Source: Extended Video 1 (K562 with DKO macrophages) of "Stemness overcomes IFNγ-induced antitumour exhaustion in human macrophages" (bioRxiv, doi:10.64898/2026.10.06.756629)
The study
The authors delete the transcription factors MAF and MAFB in human induced pluripotent stem cells, differentiate these into macrophages (MAF-DKO), and compare them with wild-type macrophages in their response to the cytokine IFNγ and to tumour cells.

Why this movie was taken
It belongs to a co-culture assay; companion files show K562 alone and K562 with wild-type macrophages. Human K562 leukaemia cells carry a near-infrared (NIR) label, apparently displayed in blue; MAF-DKO macrophages are unlabelled and seen only in the grey transmitted-light image. In the assay, macrophages are added at about 10 per tumour cell; the text cites the video for macrophages pre-treated with IFNγ for 16 h, although the file caption does not state this. Single panel, Incucyte SX5 live imaging. The printed clock runs from 0 to 24 h, about one frame per hour (inferred from frame count). Scale bar 200 µm; field 0.88 x 0.65 mm.

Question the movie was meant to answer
What happens to the labelled K562 cells over a day in culture with MAF-DKO macrophages?

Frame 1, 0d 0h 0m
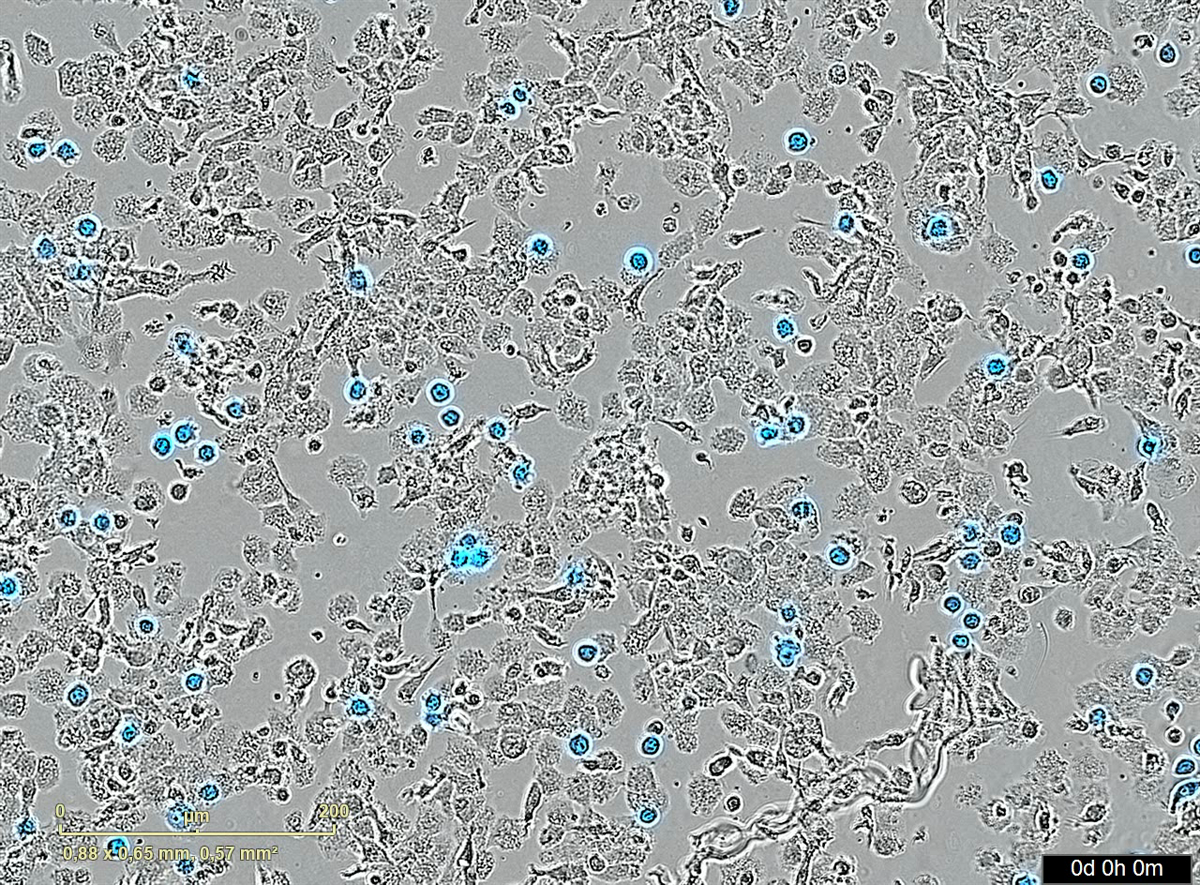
Two human cell populations share this dish: K562 leukaemia cells, which normally grow in suspension and divide about daily, and adherent macrophages lacking MAF and MAFB. In mouse macrophages, these transcription factors block re-entry into the cell cycle, and cells lacking both can self-renew (PMC11839195). IFNγ, acting through JAK-STAT1, can prime macrophages to kill, and the text suggests these cells were pre-treated. Macrophages can engulf tumour cells whole, nibble at them, kill them by contact or secreted factors, or merely slow their division. The assay asks which side prevails over a day: K562 growth or macrophage control.

At the start, the tumour cells look largely intact. About 70 carry the NIR label, mostly as compact, round bodies about 15 µm across with smooth edges, scattered singly or in small groups. The macrophages greatly outnumber them, in keeping with the planned 10:1 ratio. Many are flattened and granular, while others are spindle-shaped with long processes, so the population is firmly attached but varied in shape. Many K562 cells already touch or overlie macrophages; others sit in open gaps. Contact is therefore available, but a single transmitted-light view cannot separate a cell resting on a macrophage from one inside it. A few irregular labelled clusters could be aggregates or early damage.

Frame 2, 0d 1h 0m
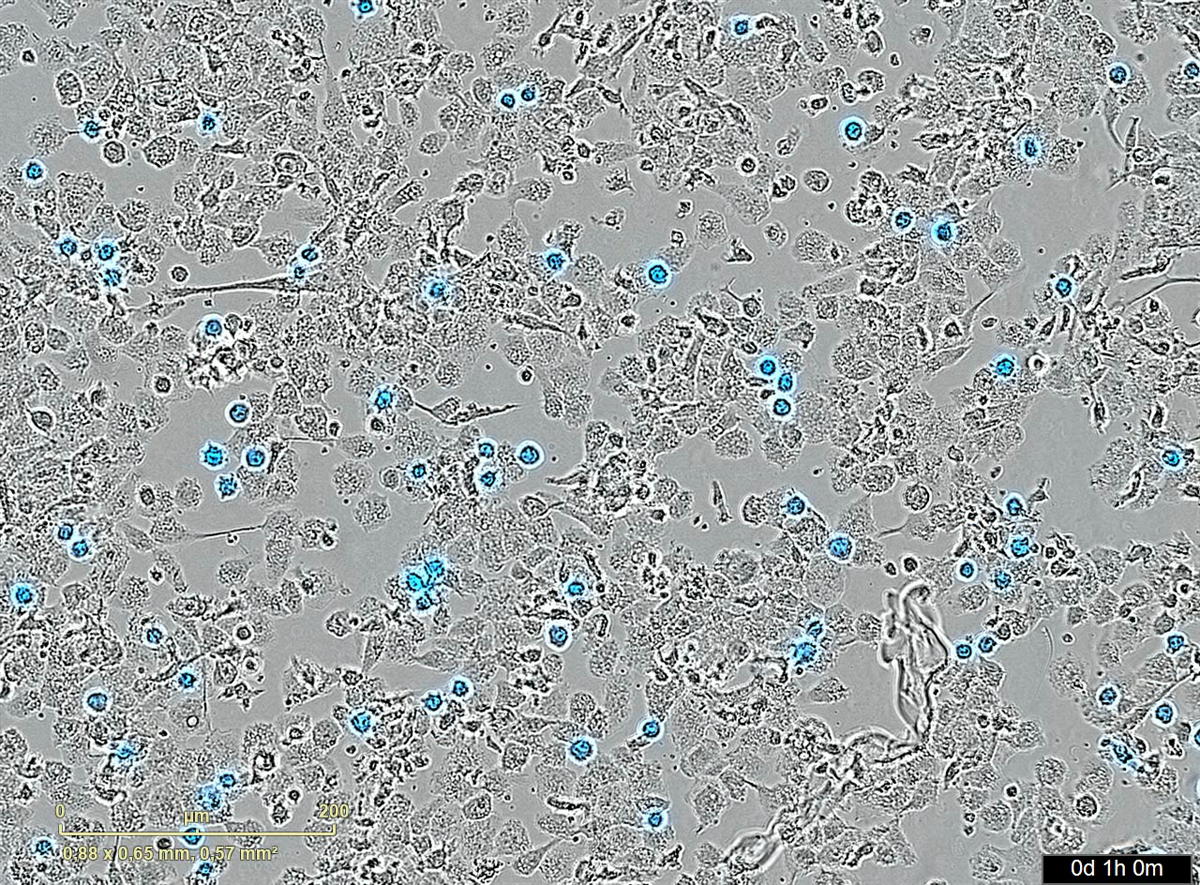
Over the first hour the two populations rearrange, but the macrophages do not measurably deplete the K562 cells. The number of labelled tumour cells stays close to the starting count, roughly 70, and most remain compact, round and strongly NIR-labelled. Any difference from the start is within counting error and movement across the field edge, so neither killing nor growth can be claimed yet.

The macrophages are actively remodelling. Many look flatter and some gaps have narrowed, while several cells have become long and bipolar, probably through actin-driven spreading and migration. K562 cells also change neighbours; as weakly adherent cells they may be carried by macrophages or by medium flow, so their displacement does not prove pursuit. Many now lie against or over macrophages, giving opportunities for recognition, but none shows clear engulfment. A few have uneven outlines, which could mean early blebbing or simply overlapping membranes. One bright irregular cluster now shows about three bodies, favouring an aggregate over a single fragmented cell.

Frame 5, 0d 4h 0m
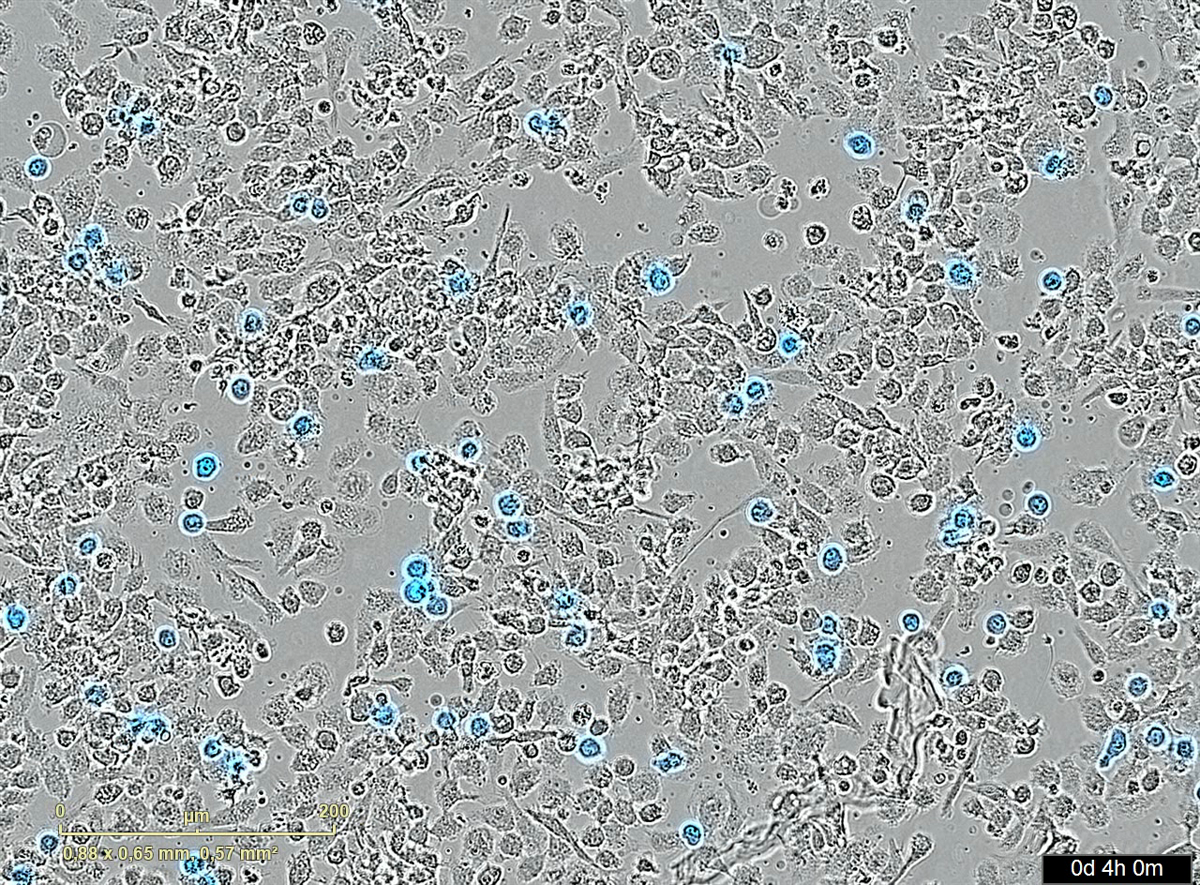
The macrophages are now engaging the K562 cells more closely, but the tumour population is neither clearly growing nor shrinking, with still roughly 70 labelled bodies. The K562 cells themselves are beginning to enlarge: the labelled area of isolated cells has widened from about 10 to 14 µm at half-maximum since the start, without loss of total label. In the companion culture of K562 alone this width stays near 10 µm, so the change is not a trait of the dye or of healthy growth. Early swelling is the likely reason, although cells flattened against macrophages or slightly out of focus would also look broader.

Several K562 cells have ragged or spread NIR outlines where macrophages touch them. Near the right side of the culture, K562 cells have drawn into one irregular labelled mass within a macrophage clump. This fits early engulfment, nibbling or membrane damage, although overlap alone could produce it and no complete uptake is resolved. K562 cells in open gaps mostly stay round.

Some macrophages have become compact or elongated, with long processes, while many others remain broadly spread, so retraction is only starting. The bright cluster separated into four round cells at 2 and 3 h, one now partly hidden behind the others, so it is an aggregate rather than a dying cell.

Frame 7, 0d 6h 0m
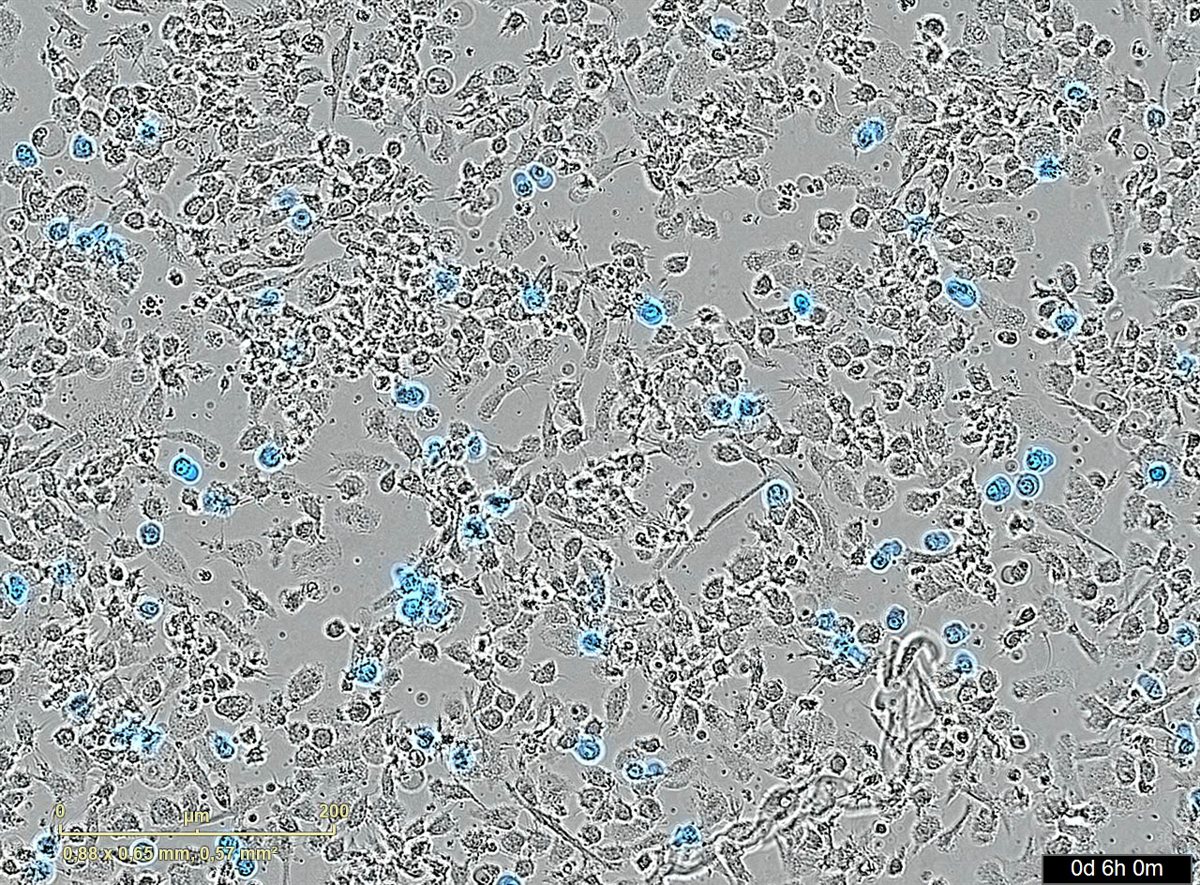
K562 cells are now ballooning, well before any are lost: roughly 70 labelled bodies remain and total label is unchanged, but about a fifth show a smooth, pale, label-filled lobe beside a darker, compact core. At 4 h this was not evident and at 5 h only a few cells showed it. Water entry with the membrane lifting off the cell contents could do this; because the lobe holds label, the membrane is still largely sealed to it. Several of these cells lie in open gaps with no macrophage around them, including a bright cell that was round at 4 h.

The bright aggregate already held four round cells at 2 h. By 6 h macrophages crowd around it and its upper cell carries a smooth lobe, so its ragged outline needs neither uptake nor an extra cell. The irregular mass noted on the right at 4 h has separated into two smooth, oval, lobed cells, which weakens its reading as engulfment. A few other K562 cells give patchy NIR signal over macrophages, perhaps from overlap or partial uptake.

Many macrophages have now contracted and bristle with fine projections, either actin-rich filopodia probing neighbours or retraction fibres left as the cells pull in. A few unlabelled cells also show clear balloons while the labelled count is still intact, so some macrophages, or K562 cells that never took label, are probably injured too.

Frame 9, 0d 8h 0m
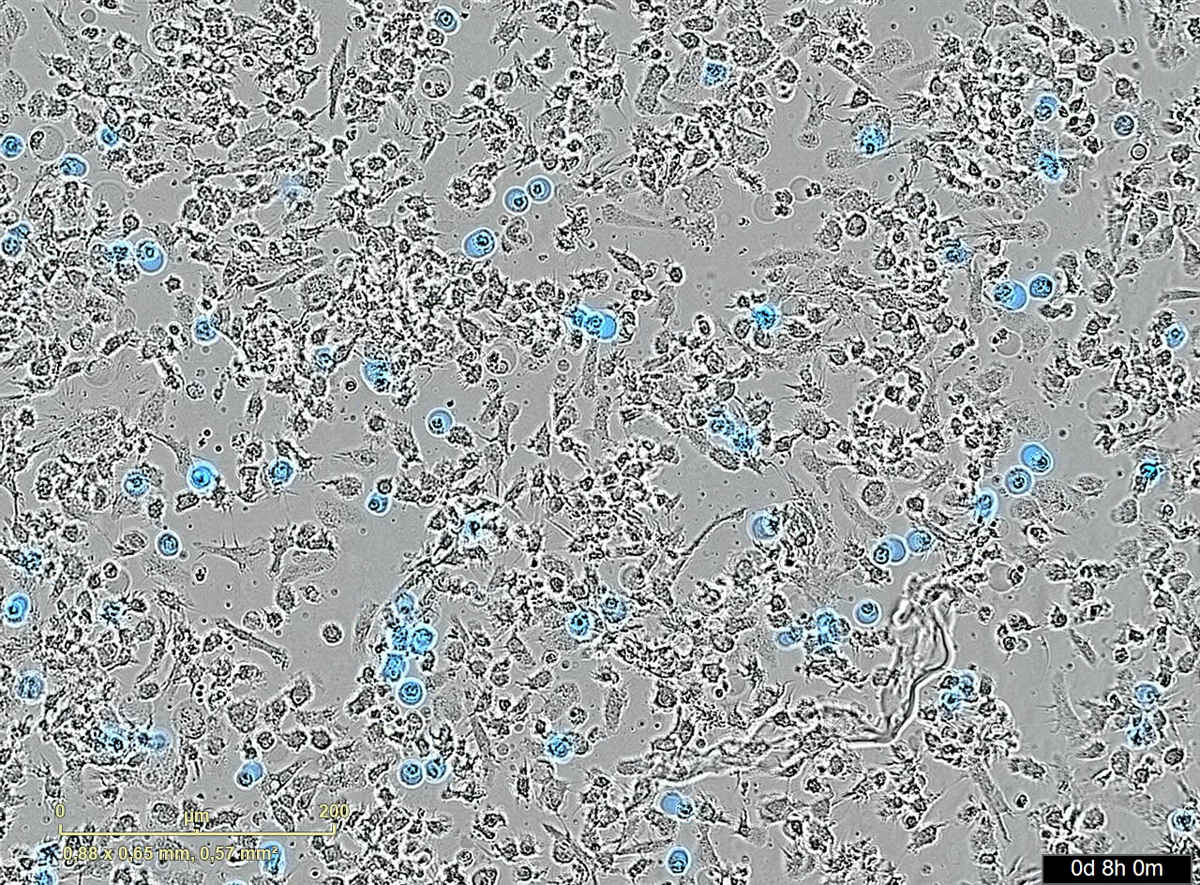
Ballooning, first evident at 5–6 h, has spread through much of the K562 population, although the cells have not been cleared: roughly 70 labelled bodies remain and total NIR label is unchanged. Many have become smooth, pale NIR-labelled discs with a dark, shrunken core, often off to one side, and the labelled width of isolated cells averages about 16 µm against 10 µm at the start. This suggests lytic injury, in which water enters, the cell balloons and its contents condense. Retained label implies that the membranes have not yet ruptured. In other work, swelling and final rupture are separable: human macrophages dying by pyroptosis stay ballooned when the rupture protein NINJ1 is silenced (PMC9754625). Floating or defocused cells could mimic some of this, and no death marker is shown.

Ballooned cells lie in gaps as well as against macrophages, so secreted toxic factors or earlier contact are both possible, and engulfment is not required. The former aggregate has loosened into a chain of about five bodies, probably joined by a neighbouring cell, weakening the case for uptake there. Macrophages remain contracted, spiky and clumped.

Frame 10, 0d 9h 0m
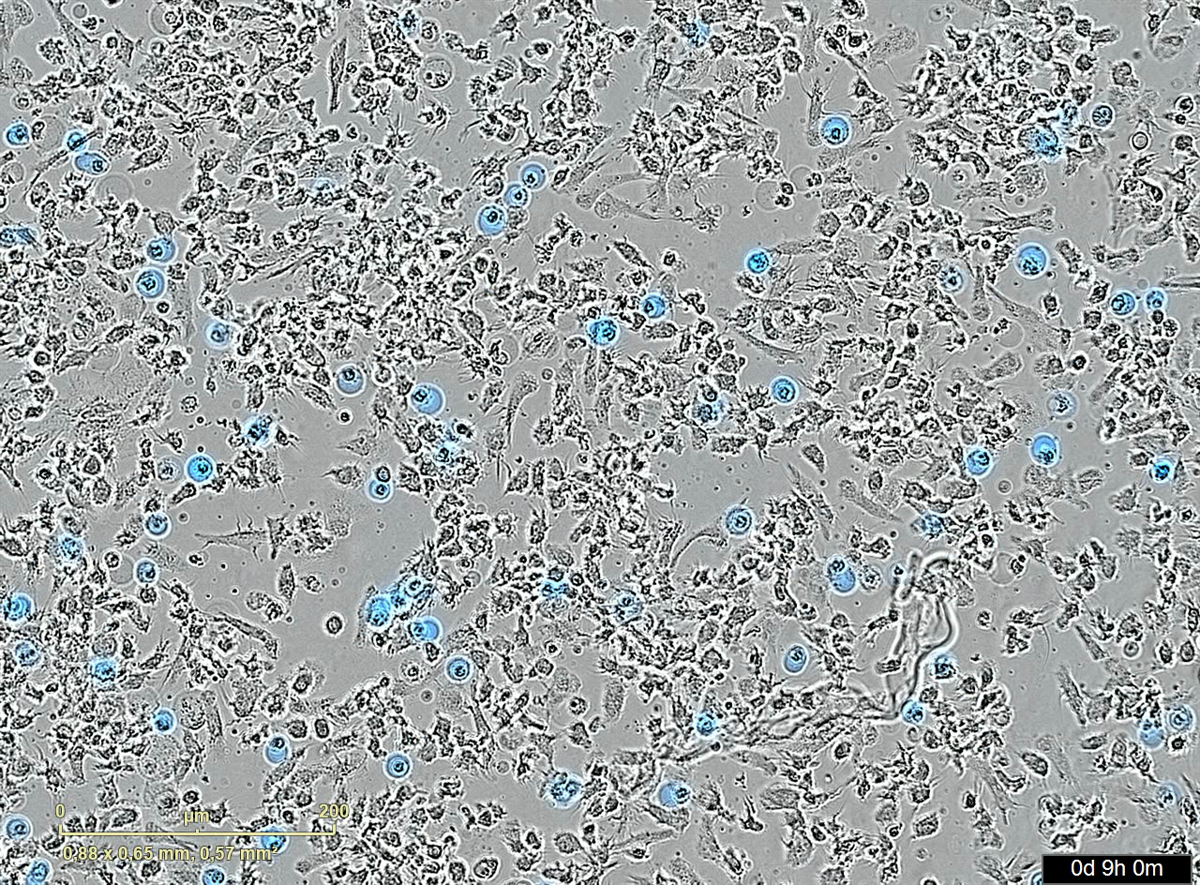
The K562 cells remain in the damaged-looking state noted at 8 h, but the macrophages have not cleared them: close to 70 labelled bodies persist, within counting error. New swollen, smooth cells with an eccentric dark core appear in several places, yet most K562 cells have moved, so hourly frames cannot show how many ballooned this hour. A cell beside a long, curved macrophage looked pale and off-centre at 8 h; a rounder cell with a central core now sits there. If it is the same cell, overlap or focus created part of that appearance, so ballooning alone does not establish lysis.

Within a central macrophage clump, one bright K562 cell of 8 h seems to have become a ragged patch, while its neighbour, already swollen and ringed at 8 h, is a paler ringed cell. Contact-dependent injury or partial uptake could explain the patch, though overlap and movement are alternatives. The chain of five has loosened further, with two cells now outside the clump, arguing against stable capture. Macrophages stay contracted and spiky.

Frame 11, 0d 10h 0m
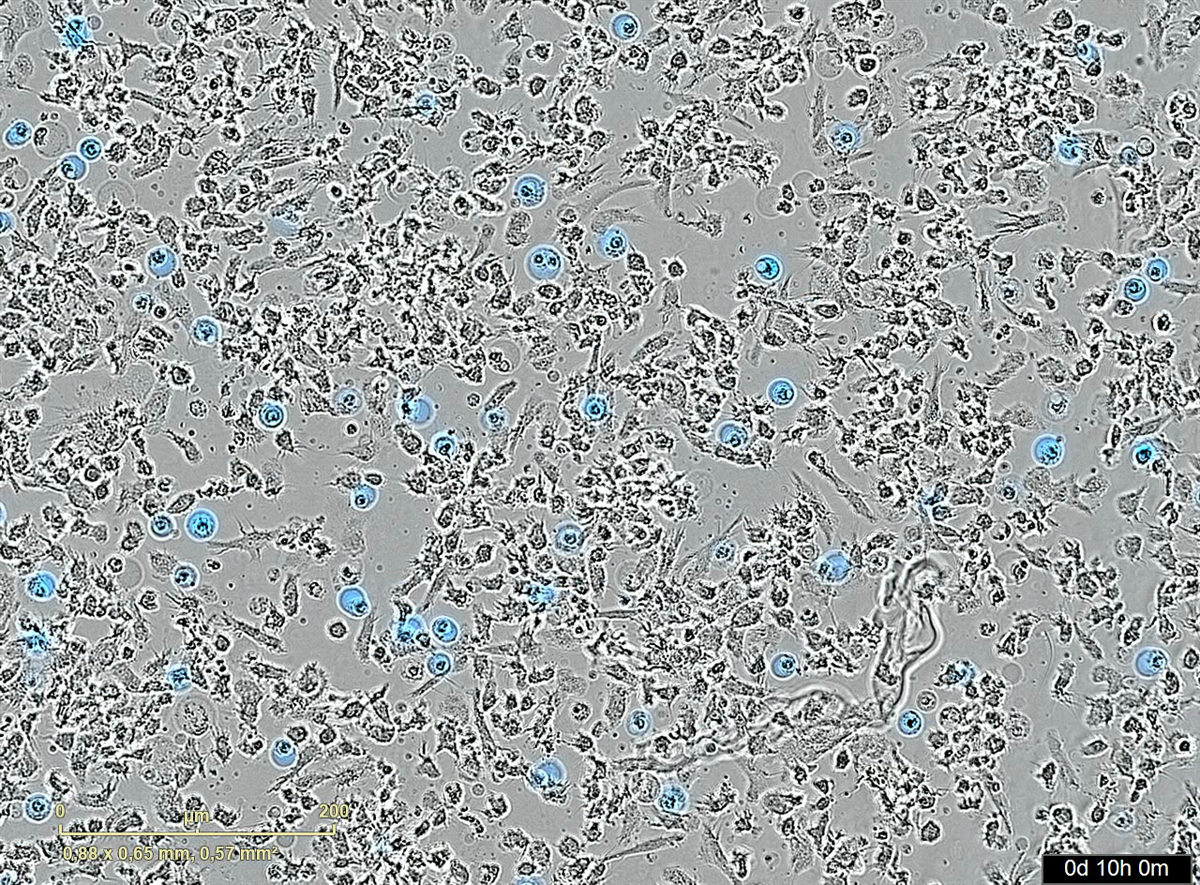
The K562 population is still sliding into injury, and its label is now starting to go: after holding steady through 9 h, total NIR signal falls by about 15% this hour, while the labelled bodies slip only from nearly 70 to about 65. Fading within cells therefore leads the fall in number. One plausible case of ballooning can be followed. A K562 cell beside a small unlabelled neighbour had a near-central core at 9 h, and is now larger and paler with its core pushed to one side. An already swollen cell nearby has apparently kept its form, so this state can last at least an hour without rupture or uptake. Another swollen cell holds two dark cores, perhaps nuclear fragments, a binucleate cell or two overlapping cells.

Contact remains reversible or ambiguous: where two ragged NIR patches lay against macrophages, smooth round cells now sit, favouring overlap or cell exchange over engulfment. A few clear, unlabelled balloons are also present. Some could be K562 cells that lost dye, but one in a gap has been unlabelled since 4 h, before label loss began, so injured macrophages or unlabelled K562 cells are likely among them.

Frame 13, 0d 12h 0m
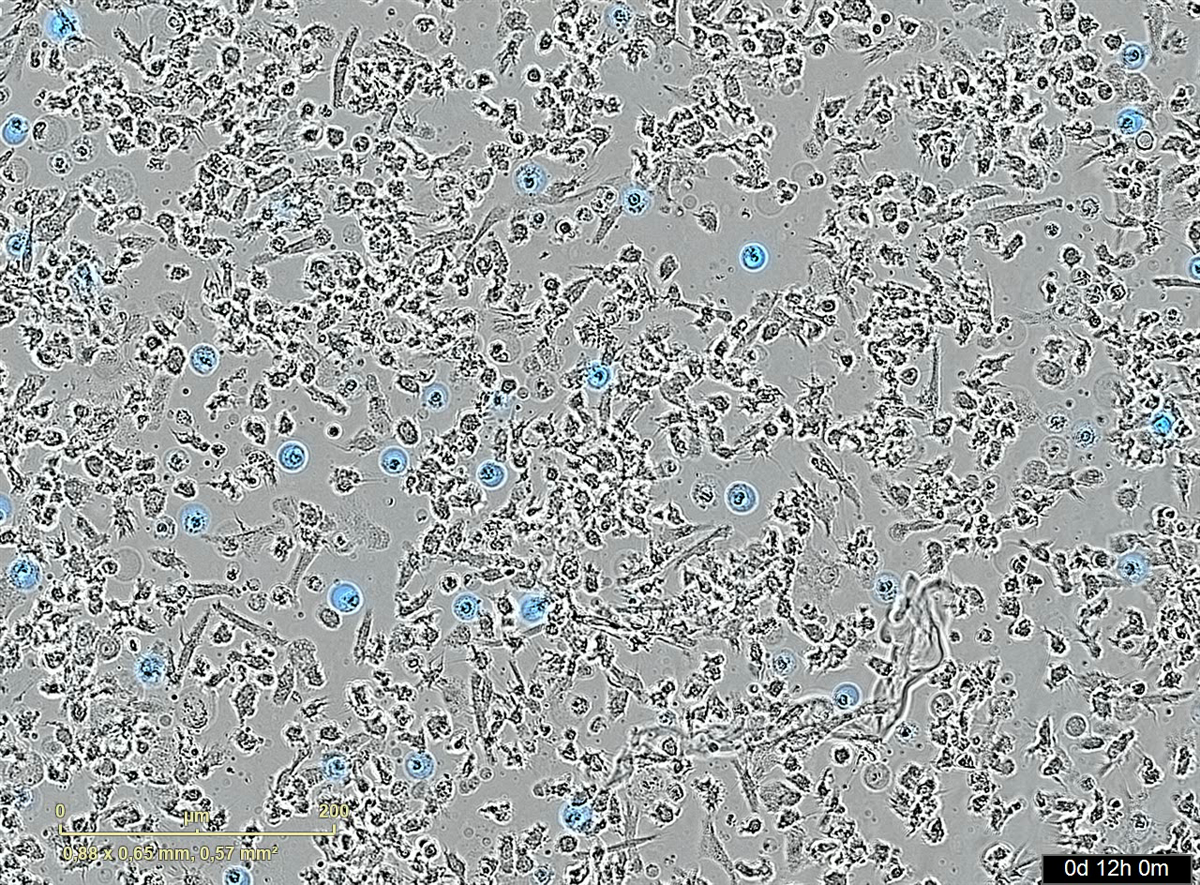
The K562 population is now clearly losing ground: about 65 labelled bodies at 10 h fall to about 50–55 at 11 h and 40 at 12 h, several of them very faint. Total NIR label falls faster, to about half its 9 h level.

Part of the drop is probably dye leaving dying cells. A strongly labelled, swollen K562 cell in a gap at 10 h appears as a pale, granular body in almost the same place at 11 h, and near the left-hand macrophage clump one of two neighbouring labelled cells has faded by 12 h while the other stays bright. That contrast, and the undimmed label in the companion culture of K562 alone, rule against general bleaching; membrane rupture and leakage fit best. Similar unlabelled granular balloons lie nearby. Some are probably emptied K562 cells, but others were present before label loss began and may be macrophages.

Fading in place without visible wrapping favours lysis over whole-cell engulfment for these cells. Uptake or drift out of view could explain other losses. The macrophages remain contracted and spiky, with some elongated cells among them.

